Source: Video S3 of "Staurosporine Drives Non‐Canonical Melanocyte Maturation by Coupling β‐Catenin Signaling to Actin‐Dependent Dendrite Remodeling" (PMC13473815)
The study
The authors treat cultured primary human melanocytes with the kinase inhibitor staurosporine, or with its solvent DMSO, and compare cell survival, shape, movement, pigment-related activity and signalling. They also apply the drug to guinea pig skin.

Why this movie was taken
It is the DMSO control of a single-cell tracking assay; a companion movie shows cells in 300 nM staurosporine. The cells are HEMn-MP, normal melanocytes from moderately pigmented neonatal foreskin, kept at 37°C and 5% CO2. It is a single panel of greyscale transmitted-light images with no fluorescent marker. Coloured dots and lines are overlays from manual tracking in ImageJ: each marks one followed cell and its path. The colours appear only to tell cells apart and report no molecule. Cells were followed from the first frame until they left the field or the recording ended. One image every 15 min for 24 h; a clock is printed top right. No scale bar is visible. The treatment is known from the caption, not from a label in the frames.

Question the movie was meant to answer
How do individual melanocytes move, and what shapes do they take, over 24 h in vehicle alone?

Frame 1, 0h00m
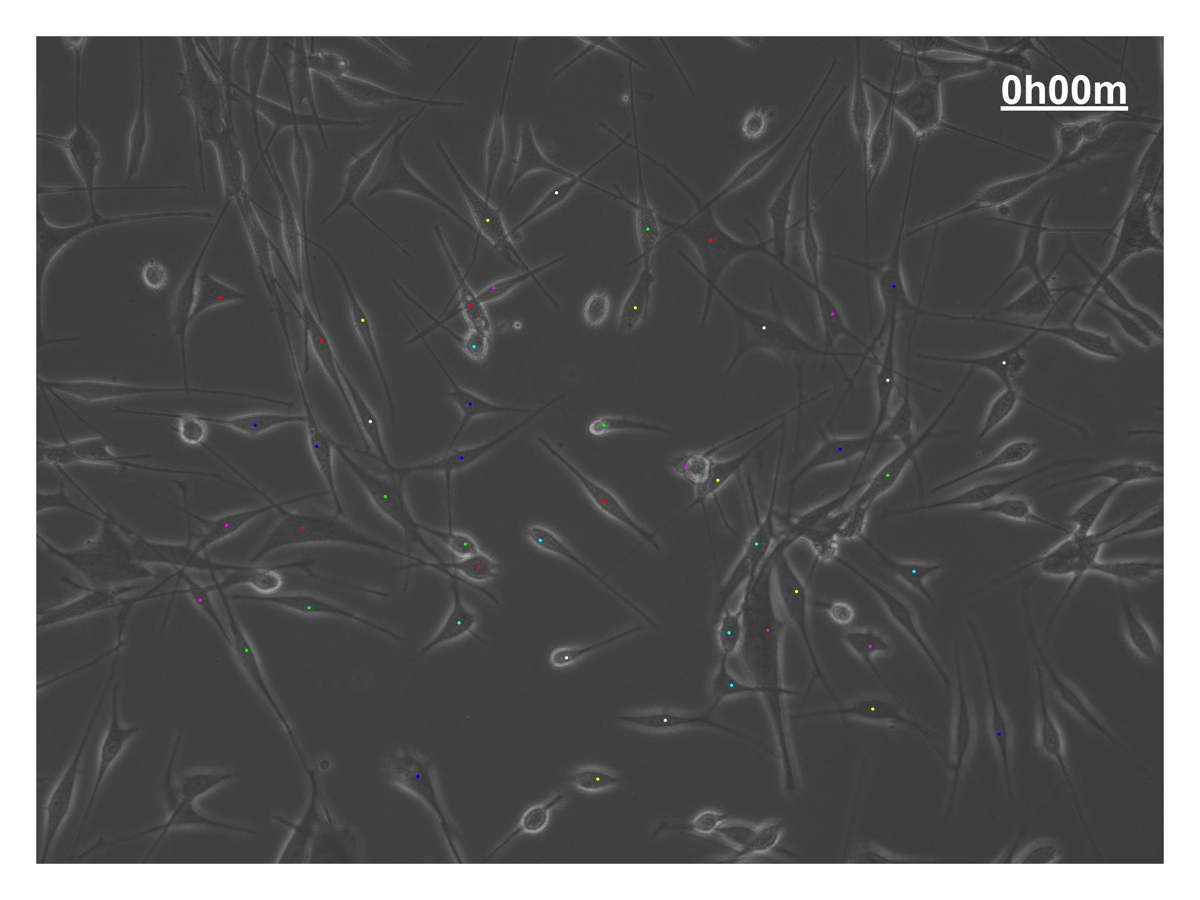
These are normal human melanocytes, neural-crest-derived pigment cells that in skin sit on the basement membrane and hand melanosomes to keratinocytes through their dendrites. Here they have no keratinocyte partners, so shape and movement reflect their own cytoskeleton, their grip on the dish, the medium and contact with one another. In melanocytes generally, microtubules support the long processes and carry melanosomes, while actin assembly at the tips, actomyosin contraction and adhesion turnover drive extension, retraction and movement of the cell body. Kinases regulate much of this, which is why staurosporine could alter it; this DMSO culture supplies the baseline.

At the start the population is well attached and already polarized. Most cells are slender spindles with two opposite processes, some have three or more, and a few have a compact body trailing a single long process, perhaps caught mid-migration or while retracting the other end. Many processes cross or touch neighbours, gathering into bundles in crowded areas and leaving open substrate between. A few cells are round with bright phase halos, so thick and poorly spread; they could be dividing, loosely attached or dying, and one frame cannot say which. The tracking dots have no paths yet, so motility is still unknown.

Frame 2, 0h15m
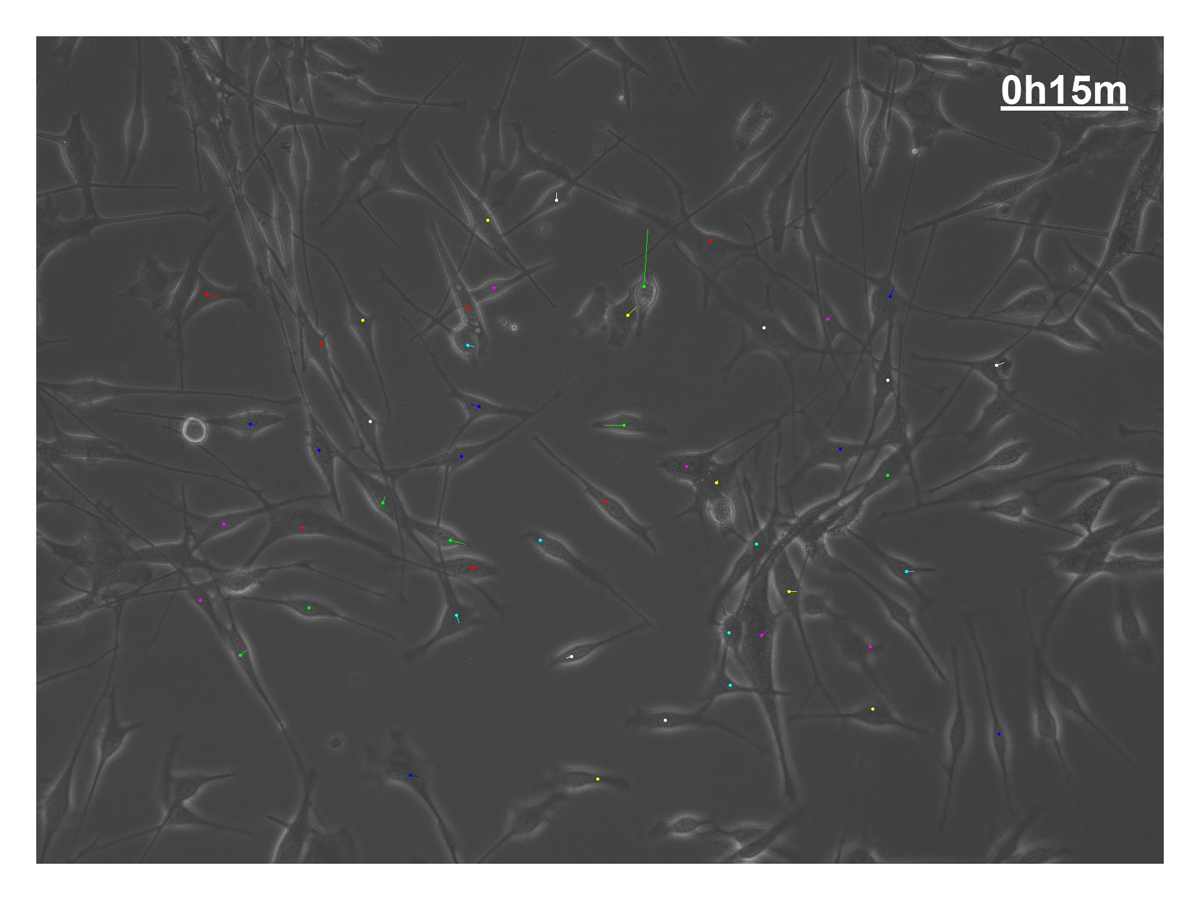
Several thick, rounded melanocytes have flattened onto the dish within this one interval, which makes dying cells an unlikely reading for most of them. One in the upper centre now has a broad, irregular edge against its neighbours, and another at left has become a many-cornered cell. Such fast spreading probably combines actin-driven protrusion with new adhesions. Because several cells spread together, a shared recovery from handling or medium change is plausible, though untested here. At least one cell at left stays round, so division or poor attachment remains possible for it.

Compact cells with a single process are also reshaping: one near the centre is now a two-ended spindle, with its body shifted toward the old process. Its short track therefore partly records re-centring rather than crawling. The longest displacement belongs to a cell whose body travelled toward a neighbour and became rounder, probably by contraction along its process. Most established spindles barely moved, so motility is very uneven so far.

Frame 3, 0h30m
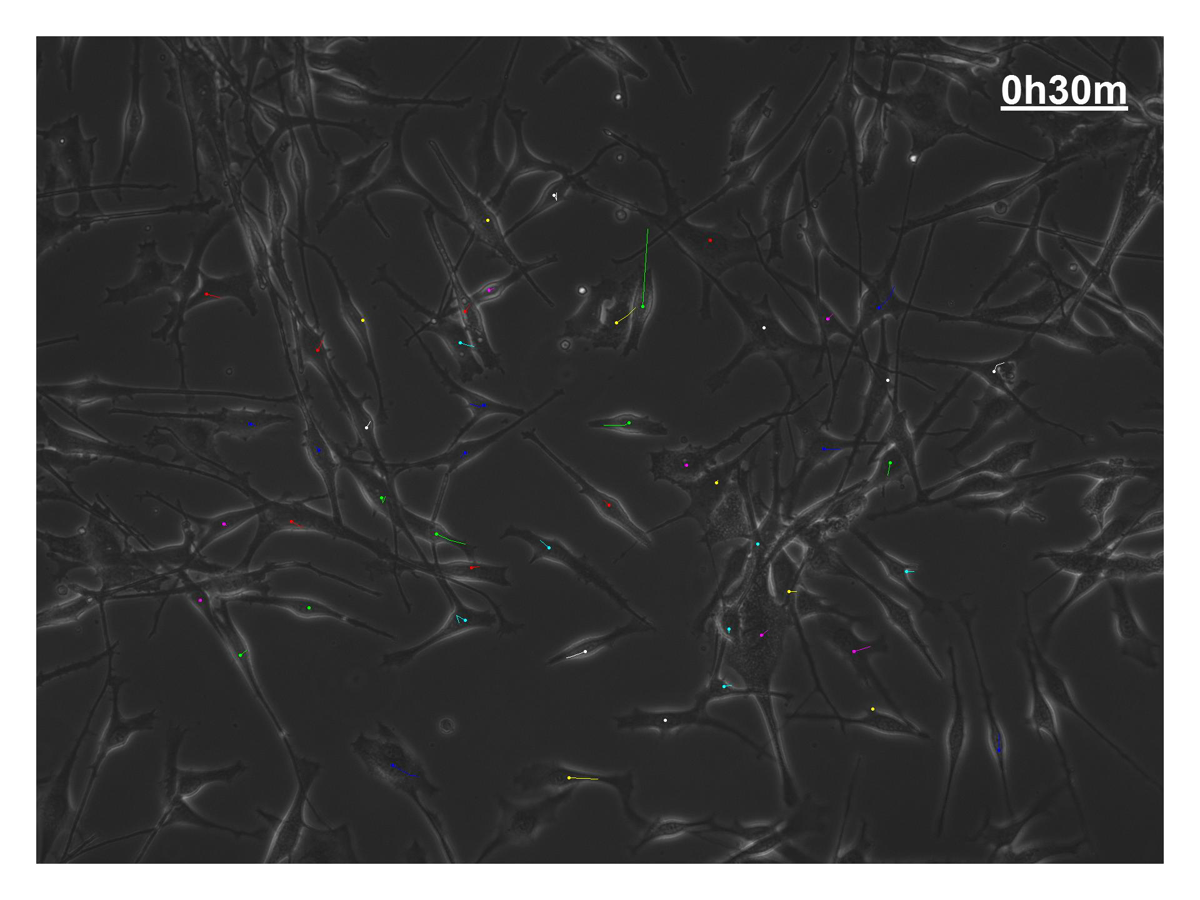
The melanocytes are still settling onto the dish, and some now crawl with a consistent direction. The last conspicuous round cell at left is gone, and a thin, flat cell lies at its position, in line with a process that was already there. It most likely spread without dividing, since no daughter pair is seen, although detachment exposing a flat cell beneath is possible. The rounded cell beside the central cluster has also flattened, which fits shared recovery.

Near the lower edge, one cell has become a broad leaf with a spiky margin, its body advancing away from its narrow tail, as expected if actin protrusion leads and contraction pulls the body forward. The fastest early mover has slowed and lengthened beside its neighbour, so its jump looks like a brief burst. Other bodies slide along their own axis, one reverses, and most spindles stay anchored. The side spikes on many processes may not be new, because focus has sharpened.

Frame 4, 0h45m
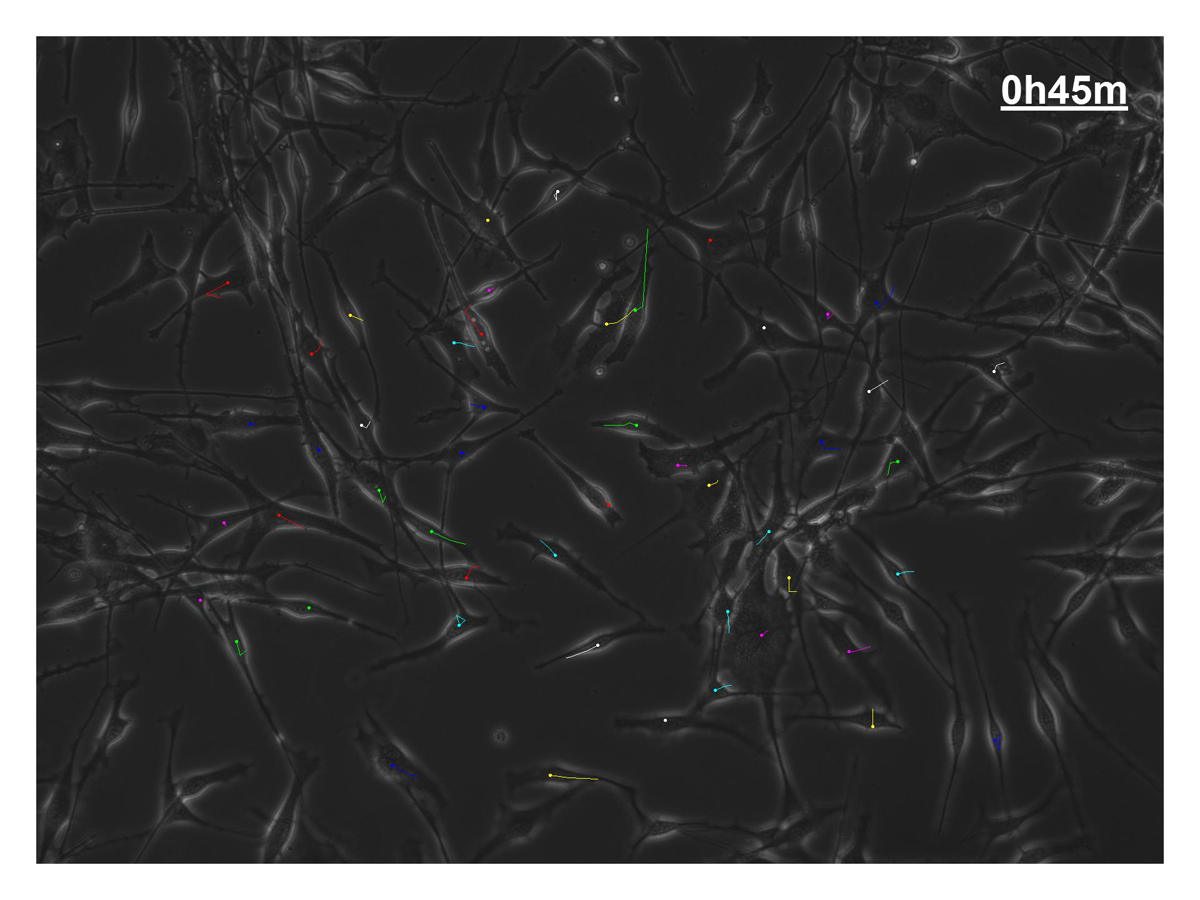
The melanocytes that had flattened broadly are narrowing again, so that spreading was a passing stage and the cells are repolarizing into spindles. The ragged cell in the upper centre is now slim and lies parallel to its neighbour, the many-cornered cell at left has thinner arms, and a flat cell beside the central cluster has become narrower and thicker. The "leaf" near the lower edge has slimmed too, but its body still advances, at a somewhat slower pace, so narrowing and crawling go together there. Probably actomyosin pulls in the flanks while microtubules and adhesions hold the long axis.

A spindle in the middle has lost most of its front process and is now blunt with one long tail, though its body barely moved. Compact single-process shapes can therefore come from retraction alone. Right of the cluster, a growing process has reached its neighbour. Two cells keep sliding in one direction and others reverse. One sideways track step below the cluster mostly reflects marker re-centring, because that body stayed on its axis.

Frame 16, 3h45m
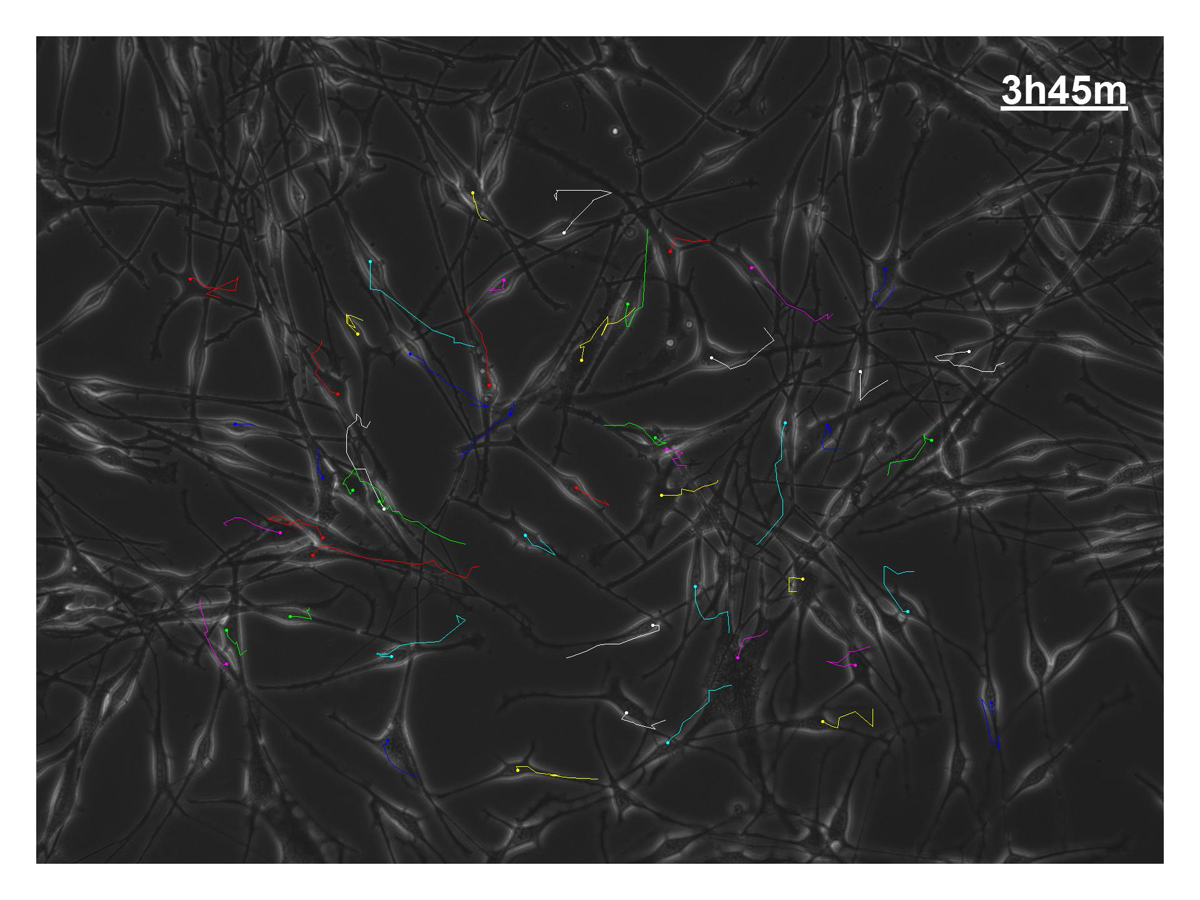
The melanocytes are now building a denser network of long processes, and many cell bodies slide along it. The two formerly ragged cells in the upper centre extended processes that reached the crossing of neighbouring processes, while their bodies moved little. Arm growth and body translocation are therefore partly separate, probably because tip assembly and new adhesions drive one and actomyosin pulling the other.

Two bodies near that crossing left in opposite directions, and others travelled toward each other along bundles at left. Processes thus act as two-way tracks, which argues against one shared directional cue. A cell left the central cluster steadily, whereas the one approaching its flank stalled early, beside a neighbour; contact may have stopped it, but this is unproven.

The blunt cell in the middle regrew its lost process as its body backed toward the tail, so that retraction did not commit it to migrate. Abrupt right-angled track steps may be marker corrections. No death or division is evident.

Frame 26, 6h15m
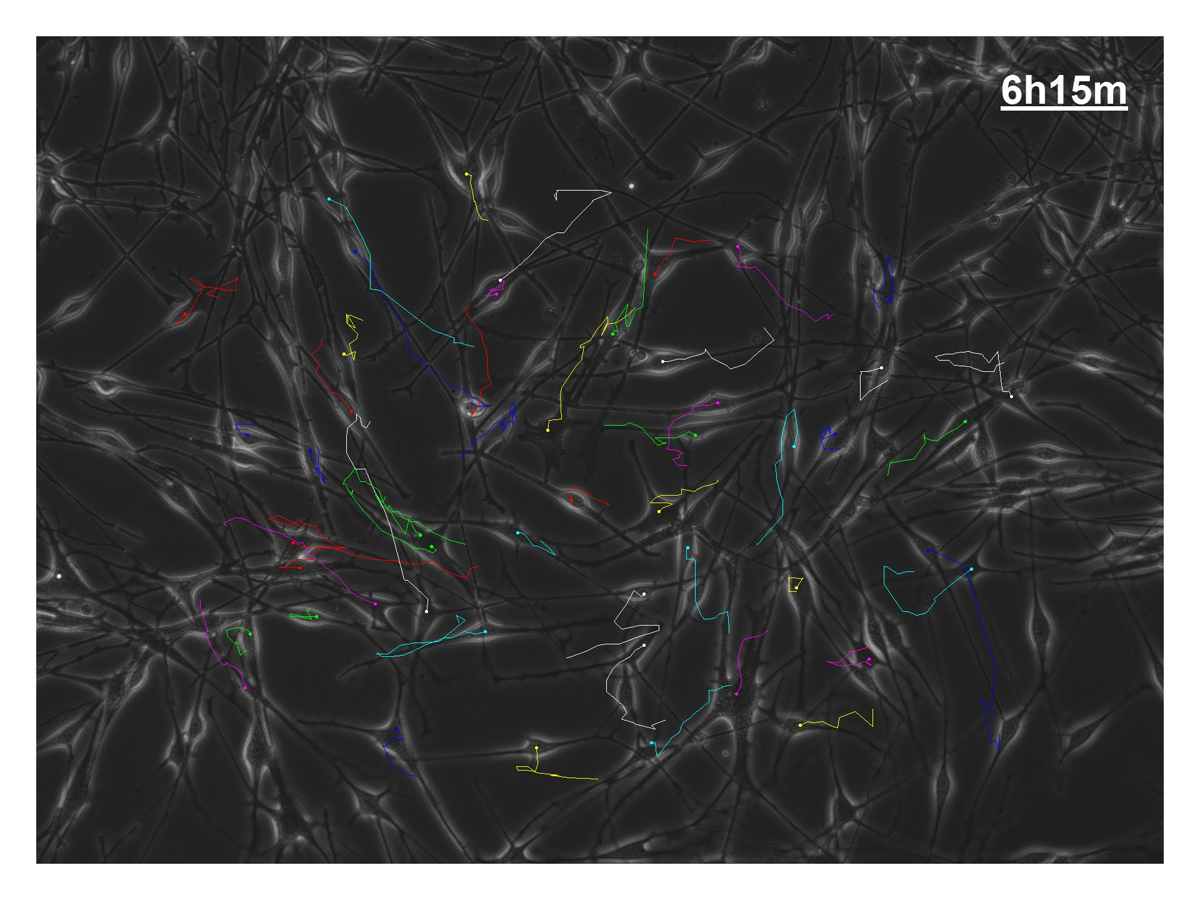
Melanocytes keep using neighbours' processes as tracks, sometimes in sequence. Left of the upper-centre crossing, one follows another outward along nearly the same path. They may share aligned adhesions, but following does not show chemical attraction. Direction stays reversible: two cells in the left bundle retrace much of their earlier route while a third continues the way it was going. At right, one cell makes a long run along its axis, then turns at a contact, probably by shifting its dominant protrusion.

Not all movement needs a bundle. A cell below the crossing leads into open space with a flat, ragged front, consistent with actin-driven spreading. The cell stalled at the cluster's flank seems to have advanced again, so contact was not a permanent stop.

One body became compact and bright on reaching the crossing, by about 5h00m, and stays so; a nearby spindle has thickened more recently. Contraction or early mitotic rounding could explain either, but no daughters are visible.

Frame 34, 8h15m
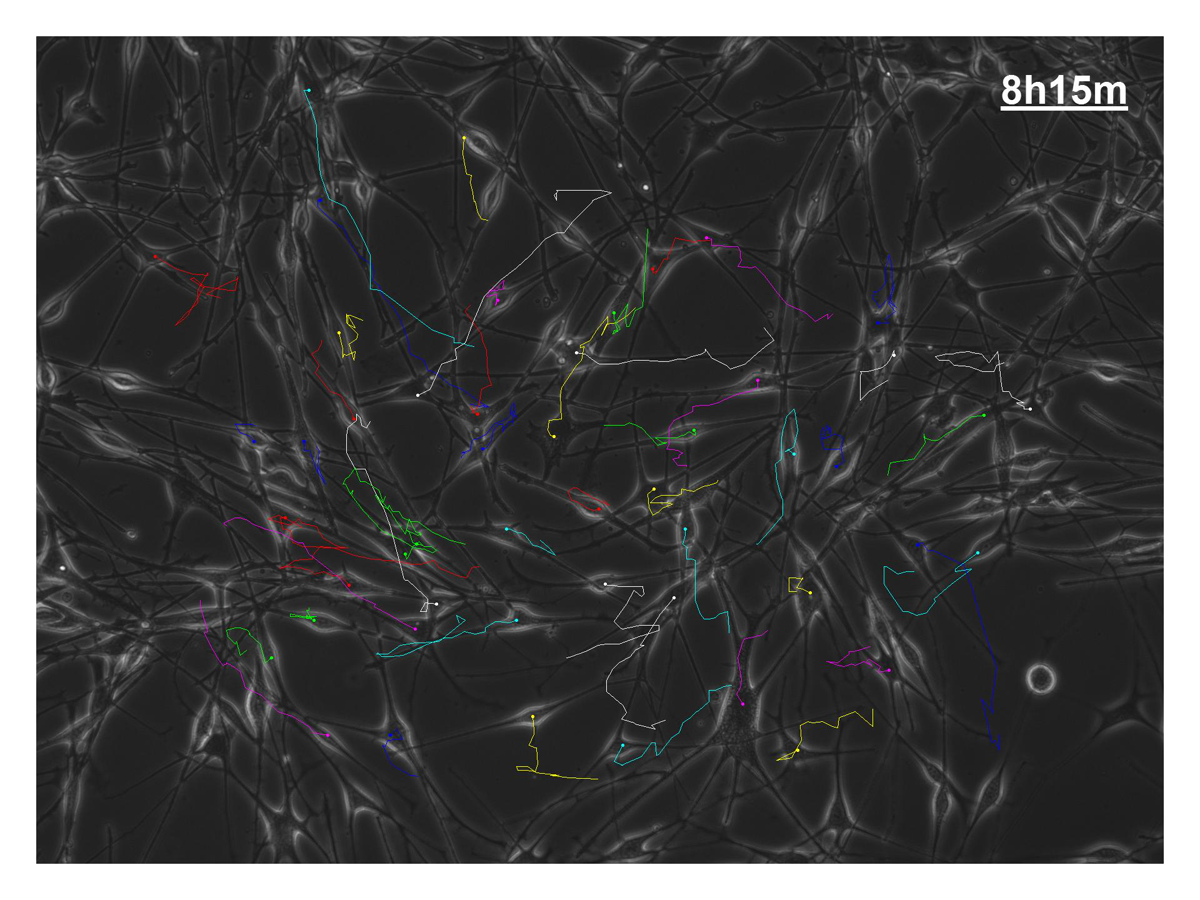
At least one melanocyte appears to divide, so this vehicle culture is still proliferating while it moves. At lower left a cell is round and bright at 7h00m and forms two adjoining rounded bodies at 7h15m; one is still round at 7h30m, and both have flattened by 7h45m. That speed and sequence fit cytokinesis followed by renewed adhesion. At lower right a spindle has rounded between 7h45m and 8h15m, losing its long processes; it may be entering mitosis or detaching, and its outcome will tell.

The compact cell at the crossing respread around 7h15m with no clear daughters. It had stayed compact for more than two hours, which favours a contractile episode over mitosis.

Migration continues mostly along processes. The leader and follower keep going outward, while another cell passes through the crossing and turns into the gap beyond, stretched between neighbouring processes. The ragged-front cell has nearly stopped, so open substrate alone does not sustain its advance; it may have lost dominance of its leading protrusion.

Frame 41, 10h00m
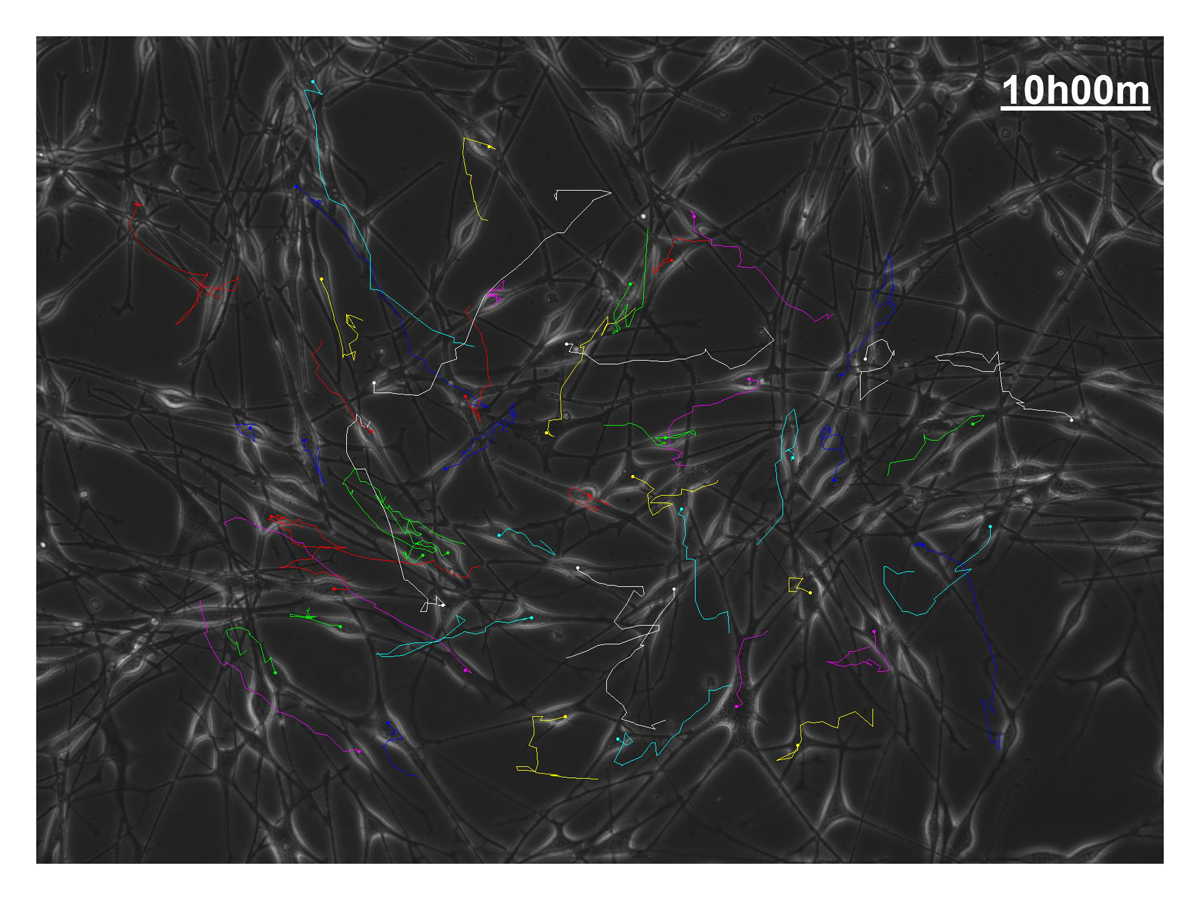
The rounded melanocyte at lower right had entered mitosis rather than died: it splits into two equal, touching round bodies by 8h30m, still paired at 8h45m, as expected for cytokinesis. By 9h00m both daughters are spindles drawing apart end to end, and by 9h15m they are slender cells, the lower one with several processes. They lengthen along faint strands that still ran from the sphere at 8h15m, probably the mother's retraction fibres; in other cells such fibres keep a memory of the interphase shape [PMC7614879]. A second division in this vehicle culture therefore ends with both daughters attached, about 30 min after they were last round.

Migration is still mostly along processes, and several runs end at crowded junctions. The cell in the gap beyond the crossing moves toward the left bundle, then turns along it after about 9h00m and is compact by 10h00m. Another at upper left slows at a hub of processes and has nearly stopped by 9h30m. Competing adhesions and contact may reset polarity there. A long-confined cell slides along the same bundle, then pauses after 9h30m, while the outward leader stalls. Motility thus remains episodic, with cells switching between parked and running.

